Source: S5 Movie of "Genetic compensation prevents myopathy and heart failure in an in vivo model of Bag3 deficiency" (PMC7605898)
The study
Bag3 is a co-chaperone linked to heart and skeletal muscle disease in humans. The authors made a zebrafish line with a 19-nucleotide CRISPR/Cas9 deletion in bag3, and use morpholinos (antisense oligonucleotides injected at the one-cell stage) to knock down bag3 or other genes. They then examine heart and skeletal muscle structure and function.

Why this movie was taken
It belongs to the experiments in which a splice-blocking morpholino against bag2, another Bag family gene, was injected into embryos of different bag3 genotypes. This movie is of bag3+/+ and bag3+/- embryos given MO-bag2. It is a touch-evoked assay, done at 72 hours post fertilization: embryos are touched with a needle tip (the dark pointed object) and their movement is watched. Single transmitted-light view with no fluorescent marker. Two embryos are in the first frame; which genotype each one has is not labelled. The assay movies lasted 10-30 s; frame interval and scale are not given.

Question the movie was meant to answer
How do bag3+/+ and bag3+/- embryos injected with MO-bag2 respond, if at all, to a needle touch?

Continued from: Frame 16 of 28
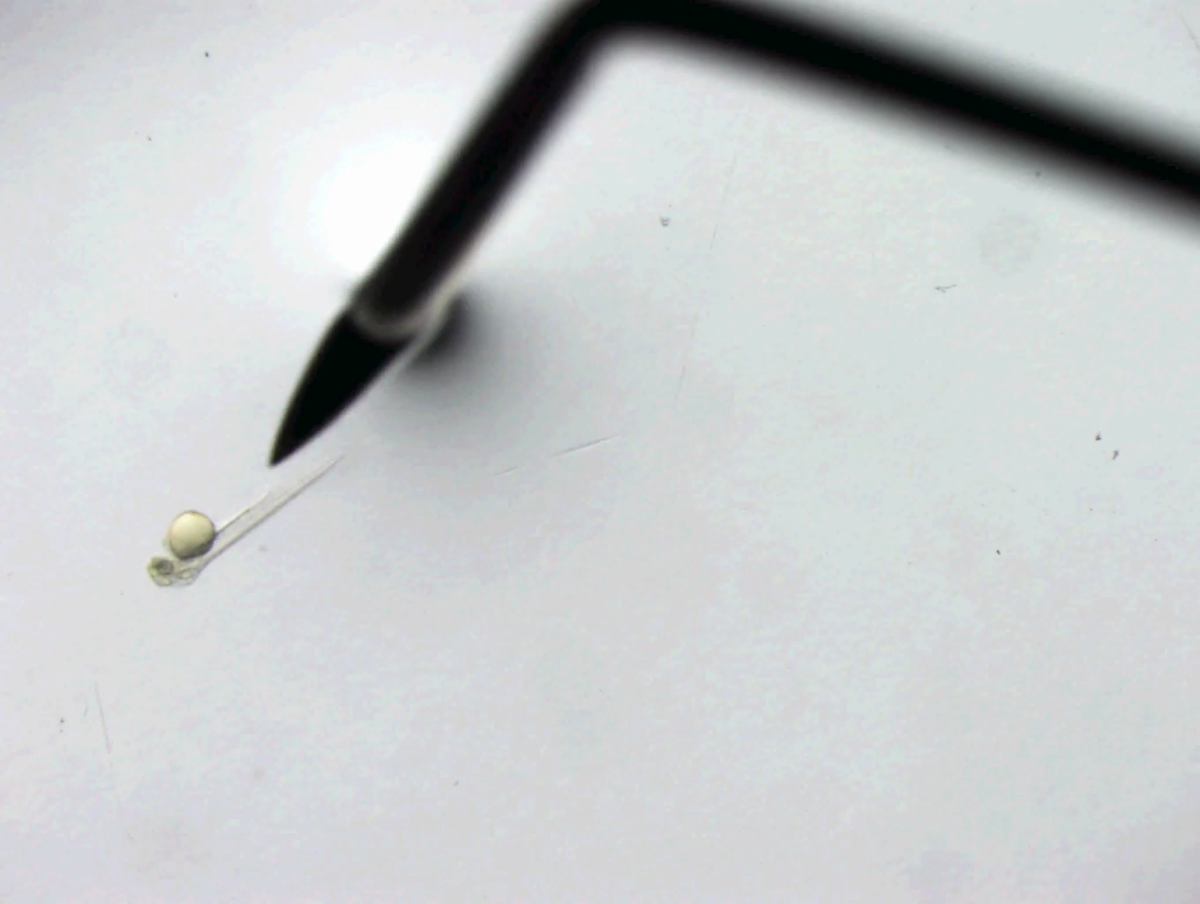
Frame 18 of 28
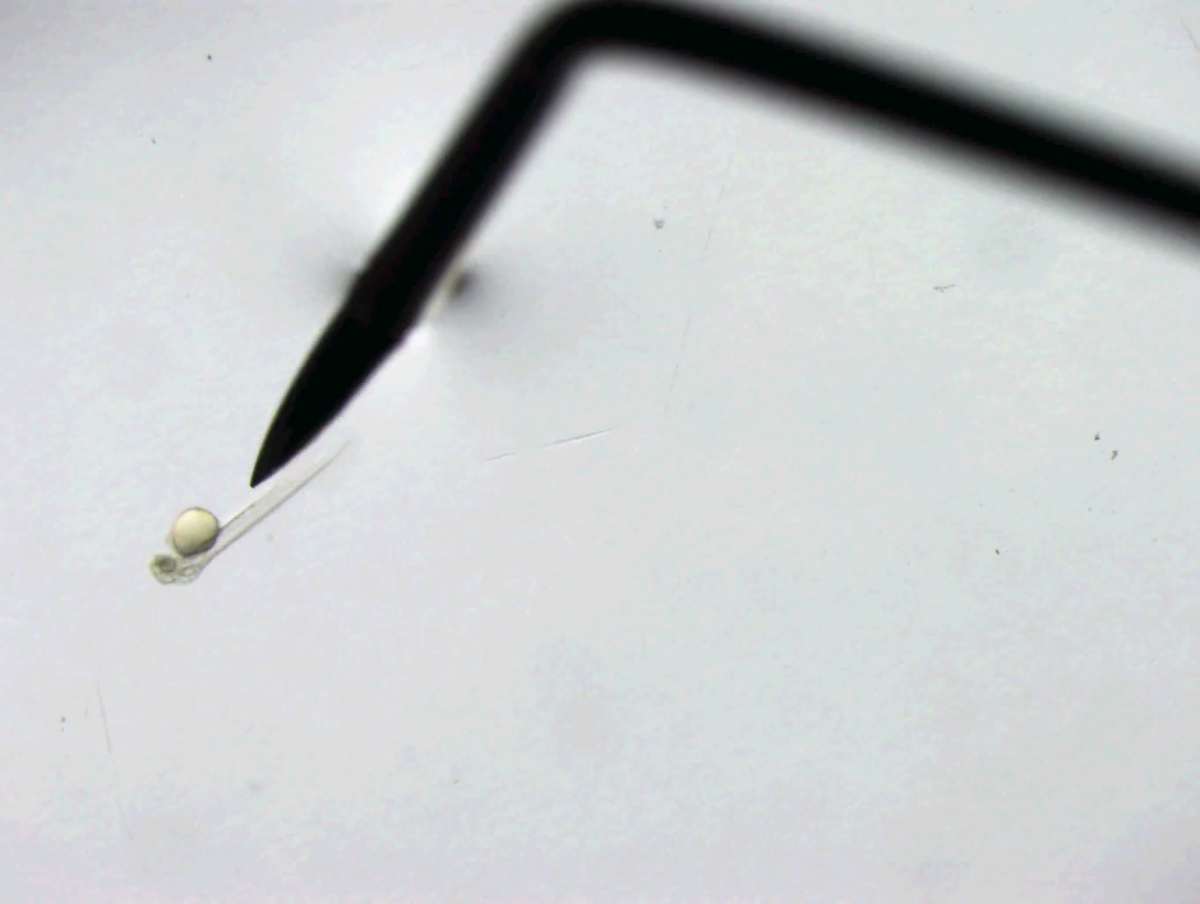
The second embryo is still at rest: neither its touch circuit nor its axial muscle has produced a visible response, although the needle has gone deeper into the water and its tip has come close beside the trunk, roughly a third of the way from the yolk to the tail end. The trunk and tail keep a straight line, and head and yolk stay almost in place. A tiny apparent shift at the tail end is matched by a similar shift of marks on the dish, so it is more likely refraction at the needle's water surface than a muscle twitch.

The tip is now near skin that Rohon-Beard endings normally cover, but a thin clear strip still separates it from the visible edge of the trunk, and no indentation or sideways push shows that those endings were pressed. Stimulation below threshold, or a response that has not yet begun, therefore remains as plausible as a failed reflex. The approach alone, with any water movement it makes, has still not triggered an escape.

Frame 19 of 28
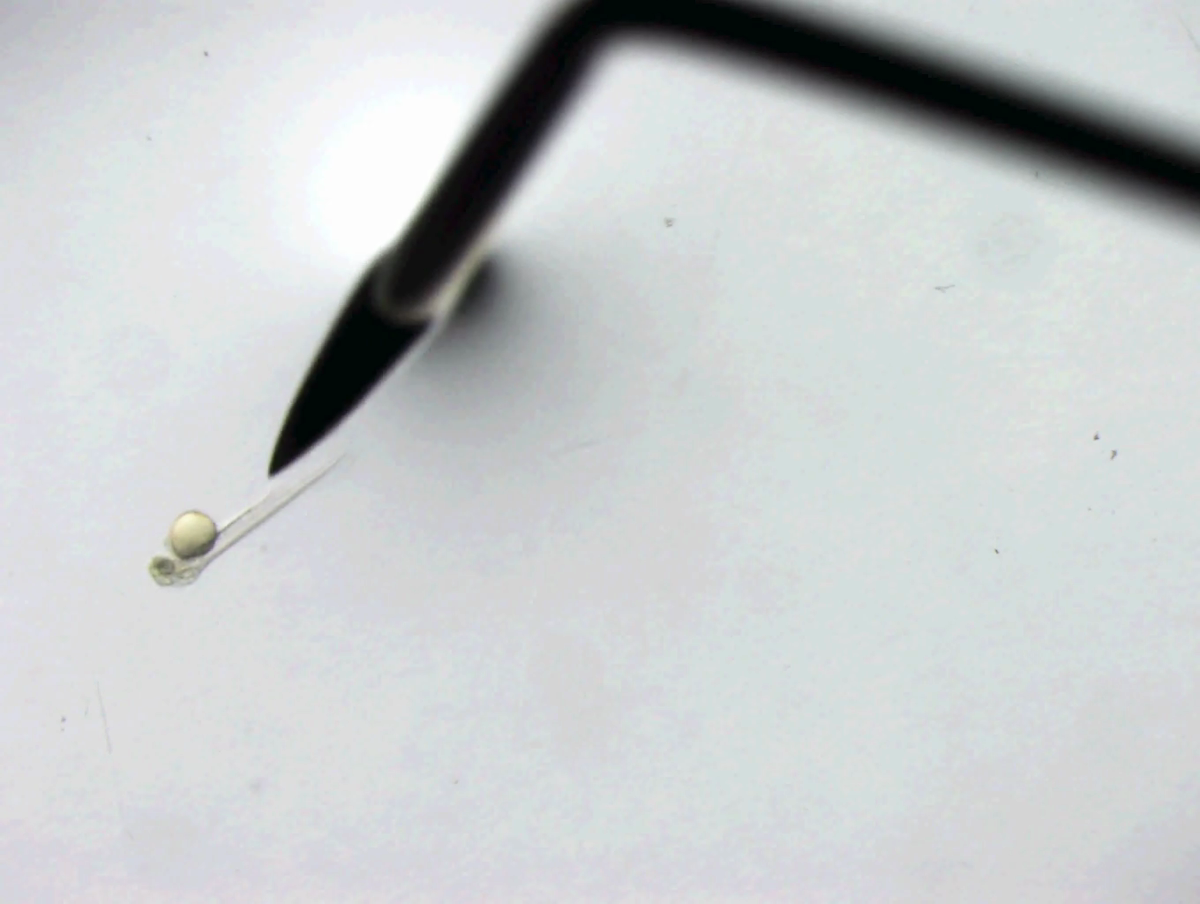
The second embryo remains at rest, with no bend, displacement or motion smear to show that its spinal circuit has recruited the axial muscle. The needle tip slides a short way tailward along the edge of the trunk, while head and yolk barely move. The tail looks slightly lower and fainter, but a nearby scratch on the dish shifts and fades in the same way, so the steeper water surface around the needle is bending the light and a muscle twitch is not needed to explain it.

The trunk is neither dented nor pushed aside, so Rohon-Beard endings in the skin have probably still not been deformed enough to fire. A weak touch that fails to evoke a reflex would look similar from above. The needle disturbing the water this close has still not visibly triggered an escape, but in wild-type fish such stimuli do not always evoke one, so this does not yet indicate a defect in nerve or muscle.

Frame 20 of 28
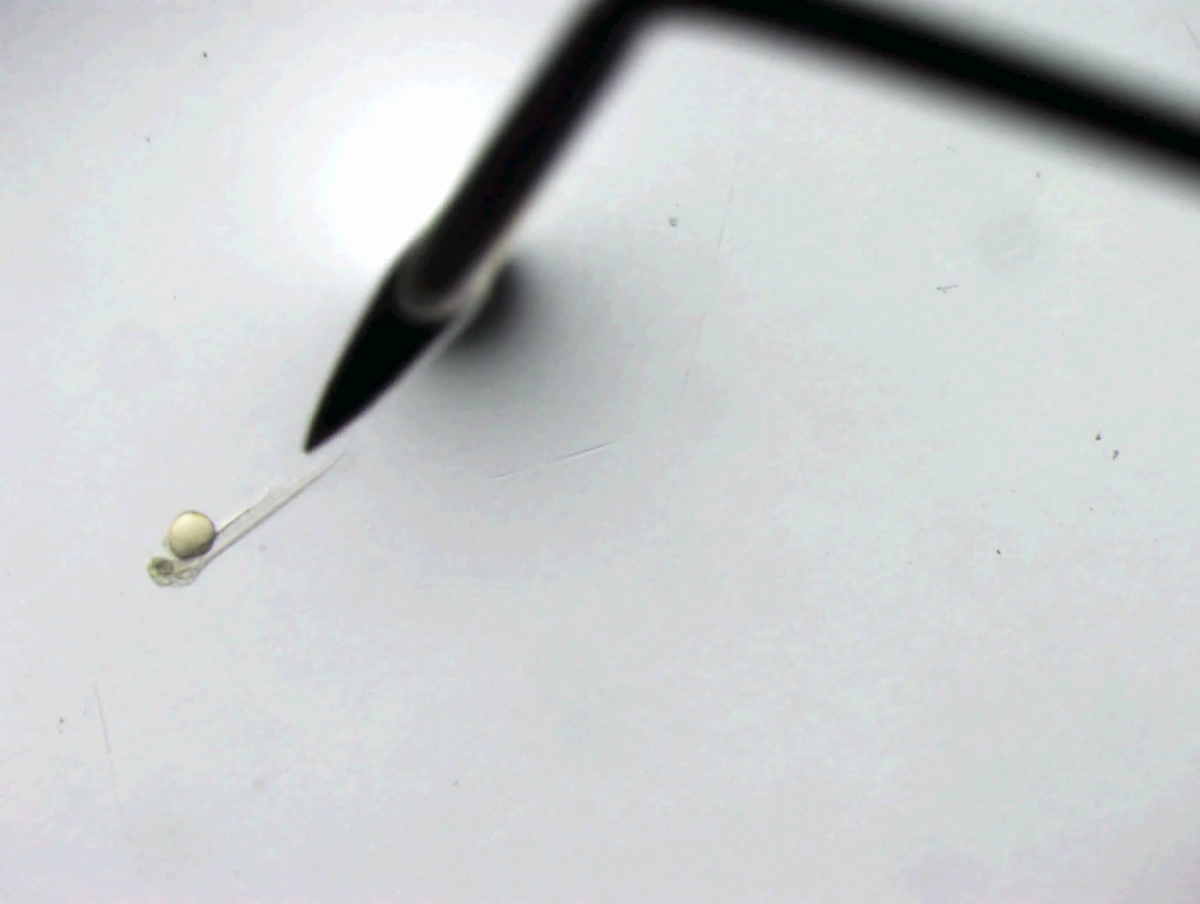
The second embryo remains at rest, and its spinal circuit has still not visibly recruited the trunk muscle. The needle tip slides nearly a fifth of a body length farther tailward until it lies beside the last part of the tail, still separated from it by a clear strip of water. The trunk and tail keep the same straight line, and the head and yolk shift no more than marks on the dish do.

The tail is neither dragged along nor released from a bend as the tip passes, so the needle probably exerted little or no force on the skin, and Rohon-Beard endings there had little to respond to. A light brush too weak to fire the reflex cannot be excluded. Movement of the needle through nearby water has also not triggered an escape. This stillness is therefore best read as the resting state before an effective touch, and it says nothing yet about whether this embryo's muscle can contract under MO-bag2.

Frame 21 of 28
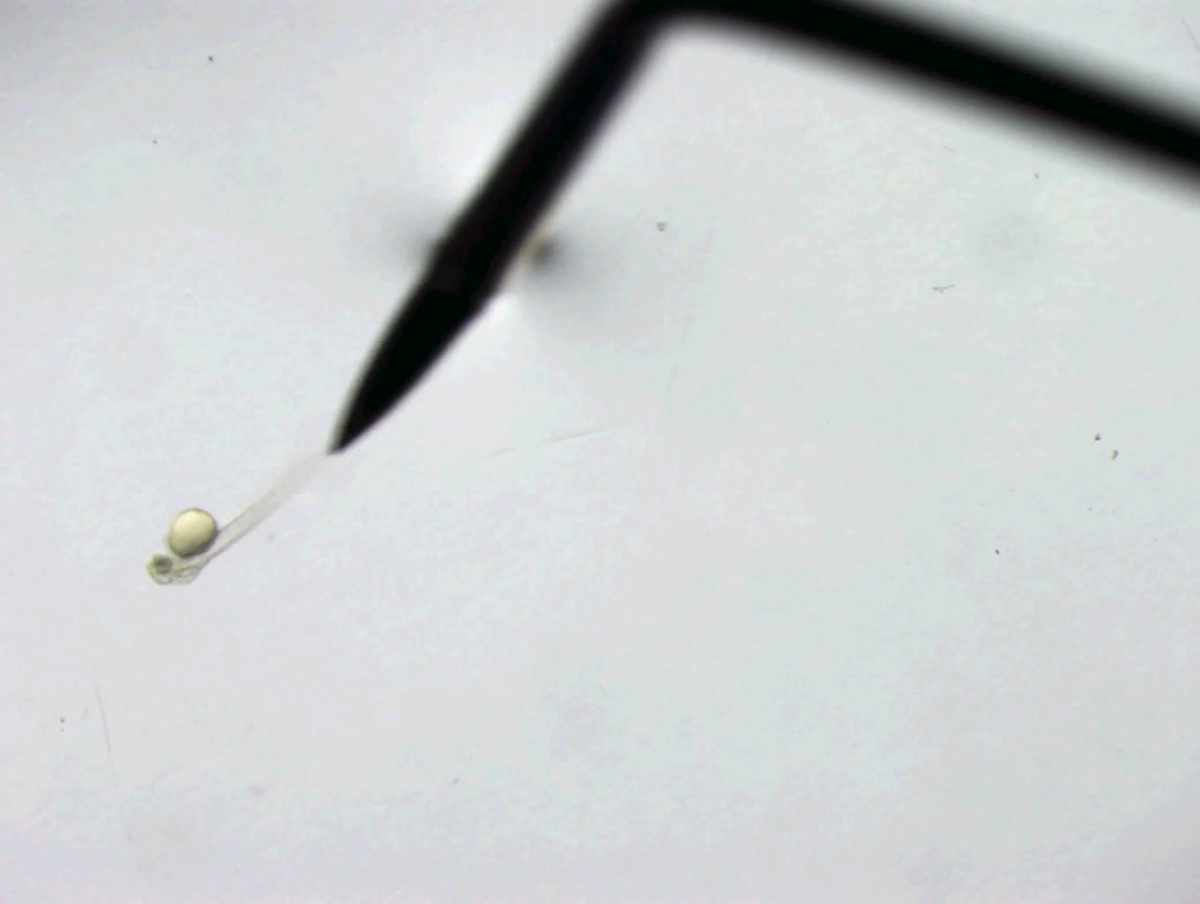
The second embryo has probably just received its first convincing touch, and its tail has begun to move. The needle tip comes against the tail about four fifths of the way back from the head, closing the strip of water between them, so Rohon-Beard endings in the tail skin could be pressed here, although a flat view cannot prove contact.

The outer half of the trunk and tail loses its sharp outline and bows toward the needle by roughly a twentieth of a body length, while the head and yolk stay sharp and almost in place. The water surface does not explain this: a mark on the dish beside the trunk has returned to its resting position and remains distinct, and with a similar surface shape shortly before, the tail was crisp. A simple push should drive the tail away from the tip, not toward it. The best reading is therefore the first one-sided contraction of trunk and tail muscle, smeared by its speed, although pressure hidden under the tip could add to the curve.

In wild-type fish, an escape bend follows effective touch within milliseconds to tens of milliseconds, so such a response at the moment of contact fits the reflex. One frame does not yet show an escape.

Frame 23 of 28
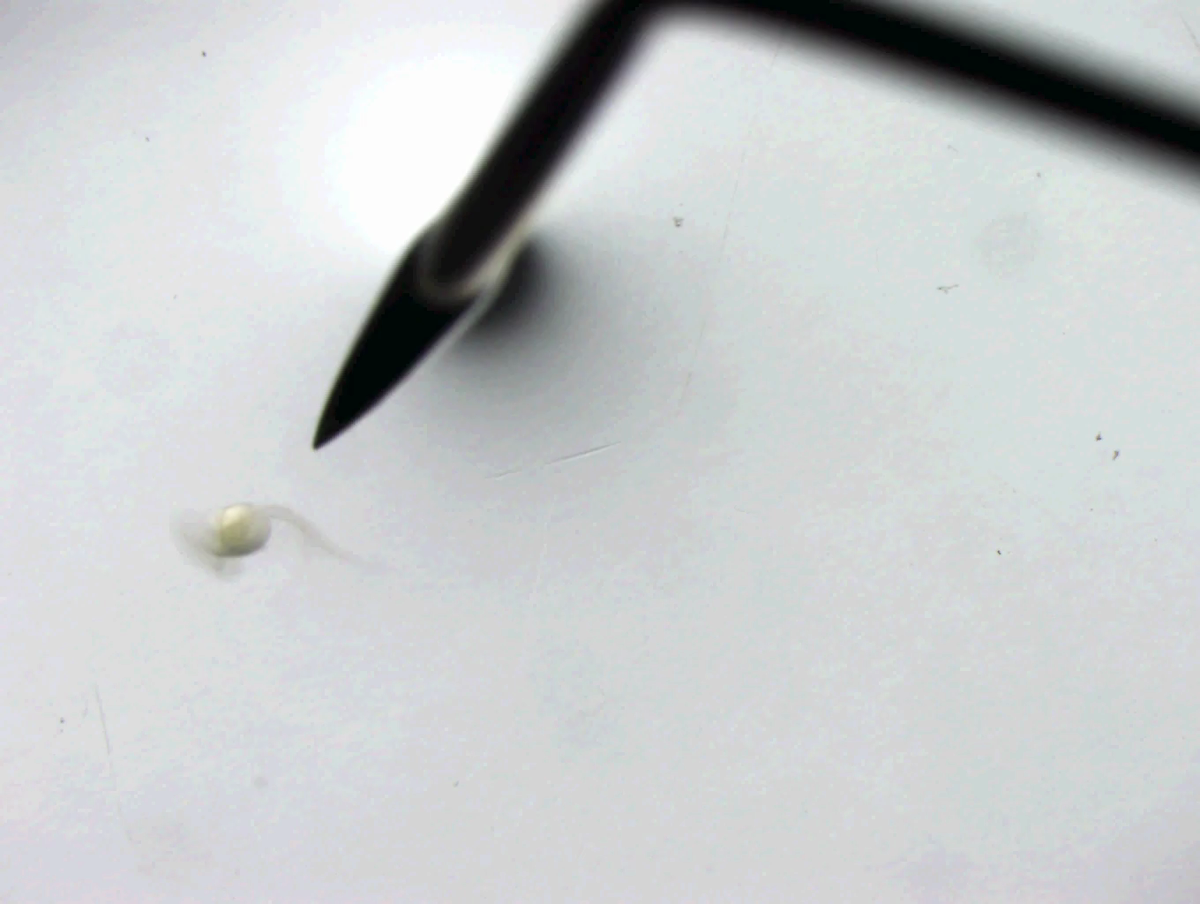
The second embryo's escape circuit has fired, and its axial muscle is now bending the body strongly. One frame after the tip met the tail, its trunk and tail curve into a bow and the head smears around the yolk. In the next frame the tail has swung across to the other side of its original line and the body forms a shallow S, clear of the needle. The tip moves only slightly, so pushing or recoil cannot easily explain that reversal or the double curve. Left and right muscle contracting in turn, with opposite bends at different levels of the body, is the better explanation, although whole-body turning adds to the swing.

The yolk shifts by only about a fifth of a body length in each step, with no headfirst advance yet, so this is vigorous bending rather than established swimming. The response right after apparent contact supports the view that the earlier stillness was rest before an effective touch. With at least one working bag3 copy, this embryo's touch pathway and muscle also work despite MO-bag2 injection.

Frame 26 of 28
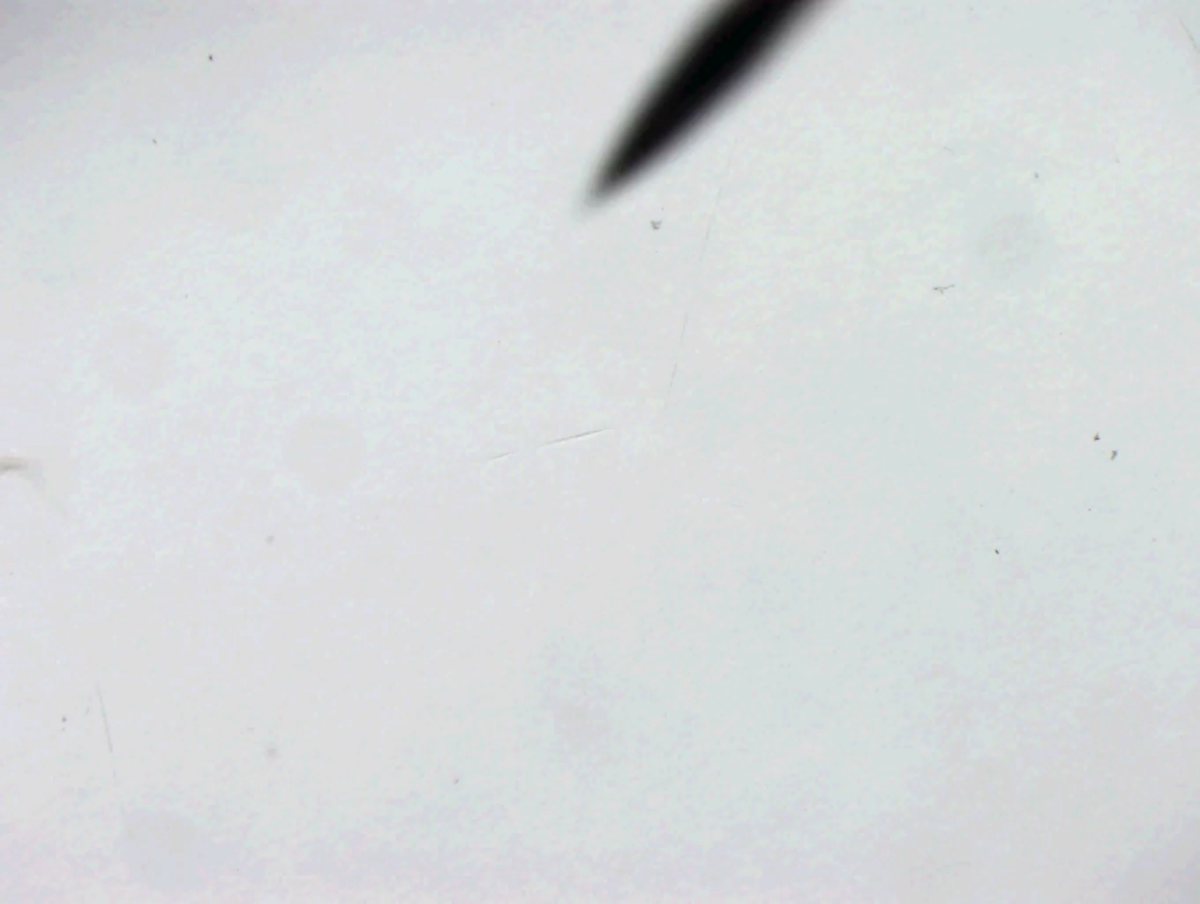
The second embryo's bending has become a swimming bout, with its spinal circuit now driving the trunk muscle rhythmically enough to propel it. It advances headfirst by about a third of a body length in each of the first two steps, then by at least about two thirds, leaving only its faint tail in view. The needle holds nearly still, then withdraws in the opposite direction, so pushing cannot explain the travel; water movement might have altered the last step slightly.

The tail traces two separate curves behind the yolk, then a fan at the exit, which fits alternating left and right contraction, though blended frames could exaggerate the doubling. The bending has also turned the fish: it swims off about 55 degrees from its resting heading, a moderate turn, whereas the first embryo turned almost around.

Both embryos thus respond to touch with sustained propulsion despite MO-bag2 injection. One bag3 copy may suffice, but unlabelled genotypes prevent that conclusion for either embryo, and sarcomere integrity and endurance remain untested.

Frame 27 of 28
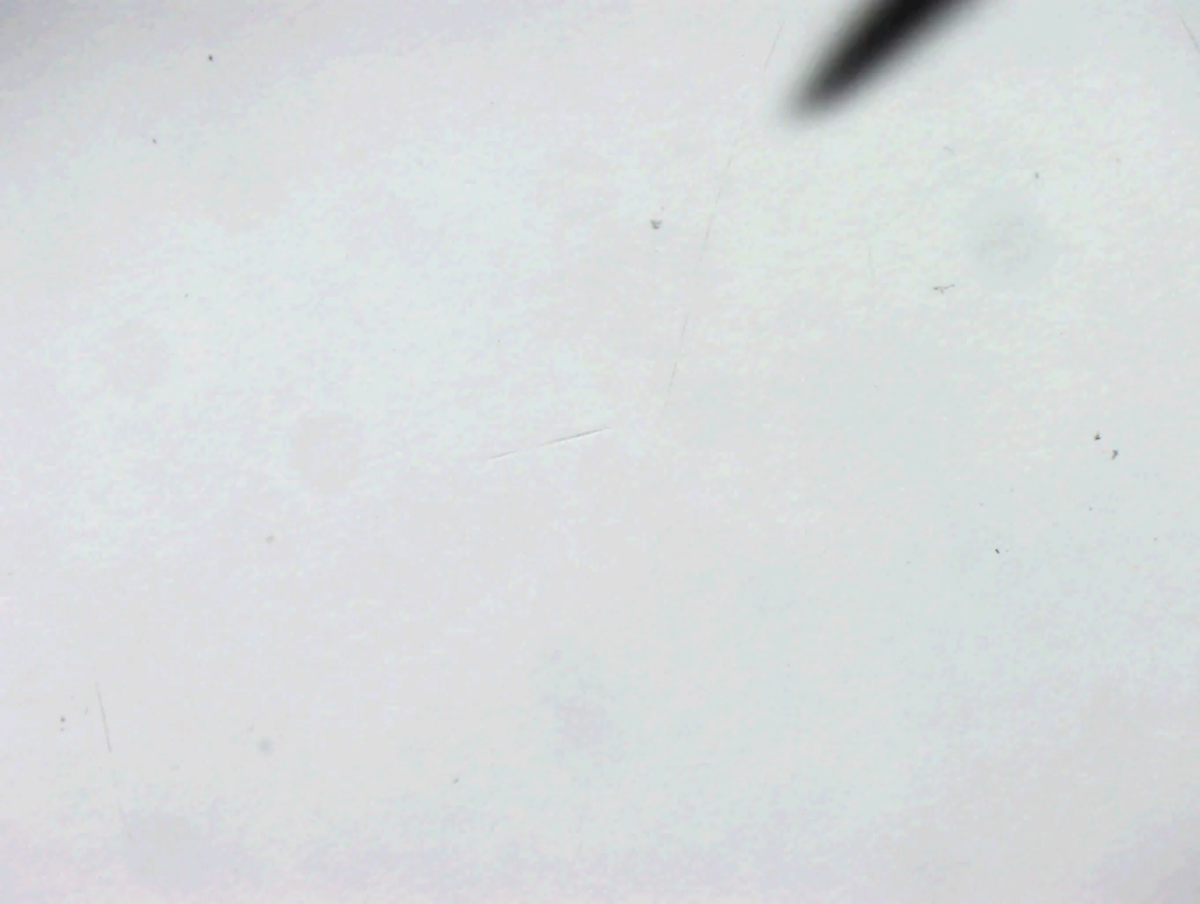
The second embryo has now left the view entirely: the last trace of its tail is gone one frame later. It needed only a small further advance, so either another tail beat or a glide on momentum from the previous ones could have finished the exit. The needle is withdrawing the opposite way and cannot have pushed it out.

Neither embryo is in view now, so the movie can no longer show when the spinal rhythm stops, how far either fish travels, or whether the muscle tires. What stands is that both embryos answered an apparent touch with swimming vigorous enough to carry them out of view, so their sensory endings, motor circuits and trunk muscle were all working despite MO-bag2 injection. This fits at least one bag3 copy being enough for this reflex, but knockdown was not shown here, genotypes are unlabelled, and subtle sarcomere damage could go unnoticed in such a short bout.

